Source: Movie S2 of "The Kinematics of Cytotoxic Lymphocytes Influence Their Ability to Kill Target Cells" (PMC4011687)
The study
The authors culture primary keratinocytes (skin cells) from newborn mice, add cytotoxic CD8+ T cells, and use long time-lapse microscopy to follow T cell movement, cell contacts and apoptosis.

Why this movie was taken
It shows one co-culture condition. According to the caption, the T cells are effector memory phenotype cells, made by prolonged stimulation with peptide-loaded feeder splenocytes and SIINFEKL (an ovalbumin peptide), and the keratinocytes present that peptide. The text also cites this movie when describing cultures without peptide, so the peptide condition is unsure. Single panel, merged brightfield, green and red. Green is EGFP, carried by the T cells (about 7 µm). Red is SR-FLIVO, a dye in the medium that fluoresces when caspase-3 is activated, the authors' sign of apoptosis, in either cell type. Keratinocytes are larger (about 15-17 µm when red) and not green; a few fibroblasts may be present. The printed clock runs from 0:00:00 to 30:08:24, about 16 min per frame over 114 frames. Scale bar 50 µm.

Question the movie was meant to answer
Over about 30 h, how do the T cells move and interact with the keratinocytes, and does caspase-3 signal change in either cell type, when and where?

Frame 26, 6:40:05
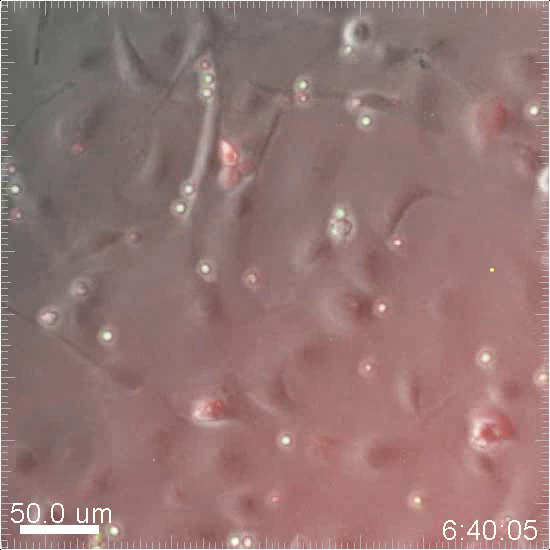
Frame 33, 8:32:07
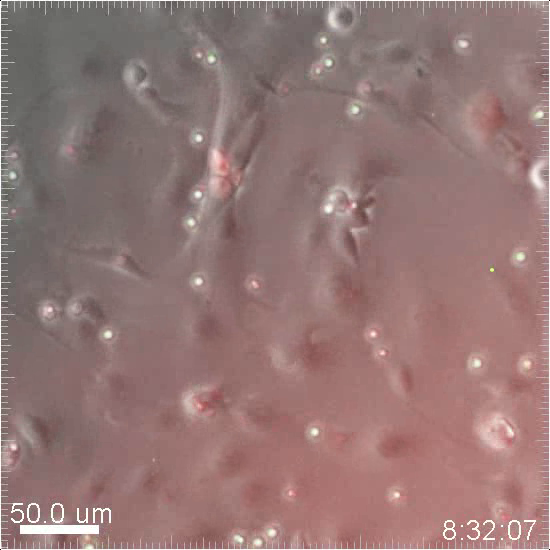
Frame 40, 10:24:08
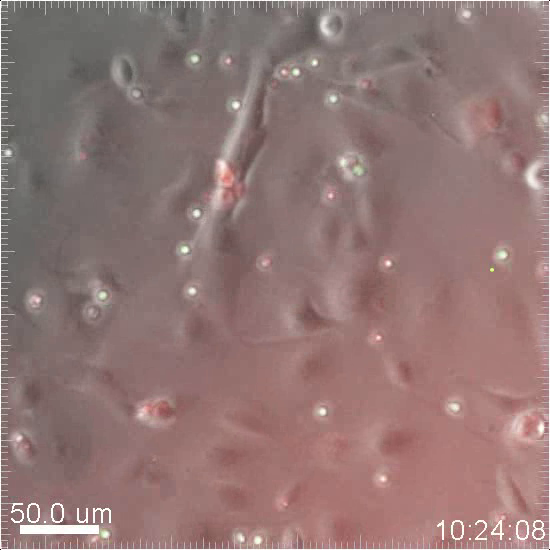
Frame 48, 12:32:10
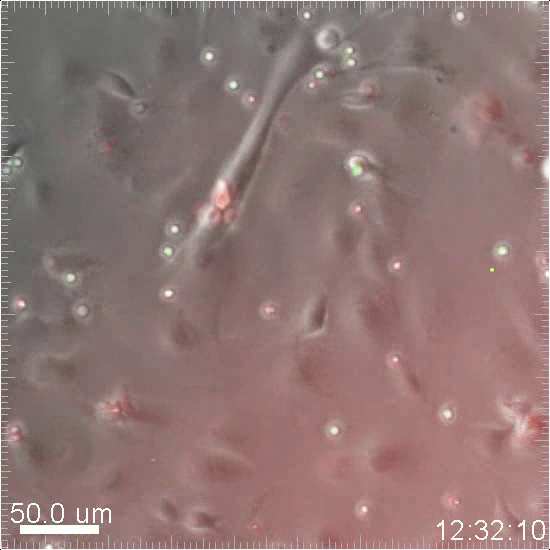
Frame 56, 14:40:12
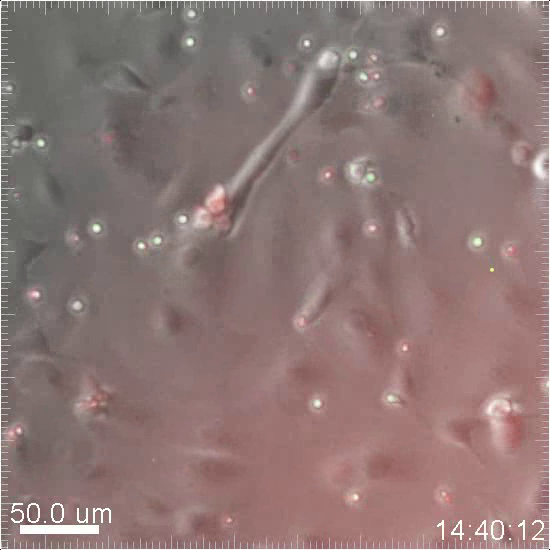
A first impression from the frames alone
Dying T cells seem to lose EGFP before they show caspase signal. Frames: the traced conversions share an order. EGFP dims from about 5:36, with faint FLIVO by 6:40; EGFP goes at 22:56-23:12, with FLIVO at 23:28-23:44; one dims at 24:48, with FLIVO by 25:20; another fades by 28:48, with FLIVO by 29:36. Knowledge: in classical apoptosis the membrane stays intact at first, so cytosolic EGFP is usually kept until secondary necrosis, whereas pore-forming or lytic death loses it early. Inference: the T cells may die by early permeabilisation, for instance fratricidal perforin or necrosis, with dye binding afterwards. The alternatives are acid quenching, or red masking a weak green signal in the merge. The order bears directly on the unknown cause of T cell death.

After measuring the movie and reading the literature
Some dying T cells lose green before red
In three of five T cells that could be followed through death in this movie, green protein faded a little before a red death dye became visible, while one switched both together and one showed both from the start, which does not establish an unusual kind of cell death.

The tests that would decide the cause of death, a membrane dye and separate red and green traces, cannot be made from these files. What follows concerns order only.

The first reader saw T cells lose EGFP before the caspase dye appeared and inferred early lytic death. The order holds for some cells. In the merged movie live T cells are nearly white, which can hide red; Movie S3 gives the same field in green under track overlays. Five deaths could be followed by eye. Green led red by a frame or more in three: a right-hand cell (green gone by frame 25, red at 27), a top cell (88, then 89) and a late lower cell (111 or earlier, then 112). In the first two the lead depends on the measure: red contrast was creeping up, or already above noise, while green was present. The lower-central cell switched both within about one frame, and what the reader saw dim at 24:48 was mainly phase brightness. The left-centre cell was red and green together from frame 1, against the rule. Several sharp automatic traces were identity swaps.

In other movies there is one clear case. A confocal S1 cell blebs for more than an hour with EGFP kept, swells, then loses green in one frame (34 to 2) while red climbs from 5 to 48 over the next seven frames. A second S1 cell shows green and red patches together, possibly from debris. In S8/S9, neither of two cells turns clearly red after losing green; one loses green in a single frame.

The S1 sequence, with the paper's statement that Z-DEVD-FMK abrogates T cell death, favours apoptosis ending in rupture over perforin fratricide. This rests on one cell and a text statement; that caspase-3 was active during blebbing is inference, and T-T contact was not scored. The S8 cell leaves lytic death possible for some cells. The EGFP strain has a nuclear signal, which weakens the reader's cytosolic premise.

The paper defines T cell death by green-to-red change (Fig 8) without giving an order in the passages read. I viewed Figures 2 and 8; Figures 1 and 3-7 remain unopened, including Figures 3 and 6, which bear on this experiment. Leakage late in apoptosis is known (PMC8720079, abstract only).

What remains is a modest caution: red may lag green loss in some T cells, so red-based death times may run late. Sampling was 12-16 min, the video is compressed, and Movie S5 was not measured.

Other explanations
(a) Early pore-forming or lytic death (fratricidal perforin, primary necrosis), the reader's reading: about 0.15. For: a large S8 green cell loses green in one frame (G-R 54.7 at f53 to -5.3 at f55; frames show f53->54), and S9 red stays at +4 to +8 to f63. Against: blebbing with EGFP kept in 1 S1 cell; reported block of T cell death by Z-DEVD. T-T contact before death was not scored, so fratricide is untested. The premise of cytosolic EGFP is doubtful, since Methods describe an EGFP strain with a nuclear localisation signal.
(b) Merge and phase-brightness artefact makes most of the S2 lag: about 0.25. For: cell 3 was mis-timed that way; the lag in cells 1 and 2 depends on the measure. Against: the S1 cell does not depend on it.
(c) Acid quenching or proteolysis of EGFP in an intact cell: about 0.1. Fits slow faders (cell 4); fits poorly the one-frame loss in S1.
(d) Bleaching: unlikely, neighbours stay green in the same frames.
(e) Tracking swaps: proven for automatic tracks 26, 123, 108; the five cells were followed by eye.

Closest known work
Nearest opened: PMC4011687 (source, passages): same cells and assay, loss of EGFP plus gain of red is the death criterion; it gives no order. What is left as new is only the per-cell order in a few cells. PMC5814191 (opened, passages): same assay with HPV E7 keratinocytes, perforin-deficient T cells and a caspase-3 inhibitor; T cell death counted, no EGFP/FLIVO order in passages read. Not opened, abstract only: PMC8720079, gasdermin E makes apoptotic L929 cells leak dextrans during secondary necrosis, a similar event with other cells and probes; PMC12328661, caspase-3/7 reporter with a constitutive fluorescent marker. A FLICA search showed no paper on dye access after rupture.

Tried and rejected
Automatic linking with alignment on EGFP half-loss: rejected, several sharp conversions were swaps. S3 automatic track ends: too many false ends under overlays. First S8 slow-fader trace, which seemed to gain red: rejected, the tracker jumped to a red neighbour; by hand positions red shows no clear rise. S3 halo values are lowered by masking of markers and lines and are used only as trends. S5 was not measured and T-T contact was not scored.

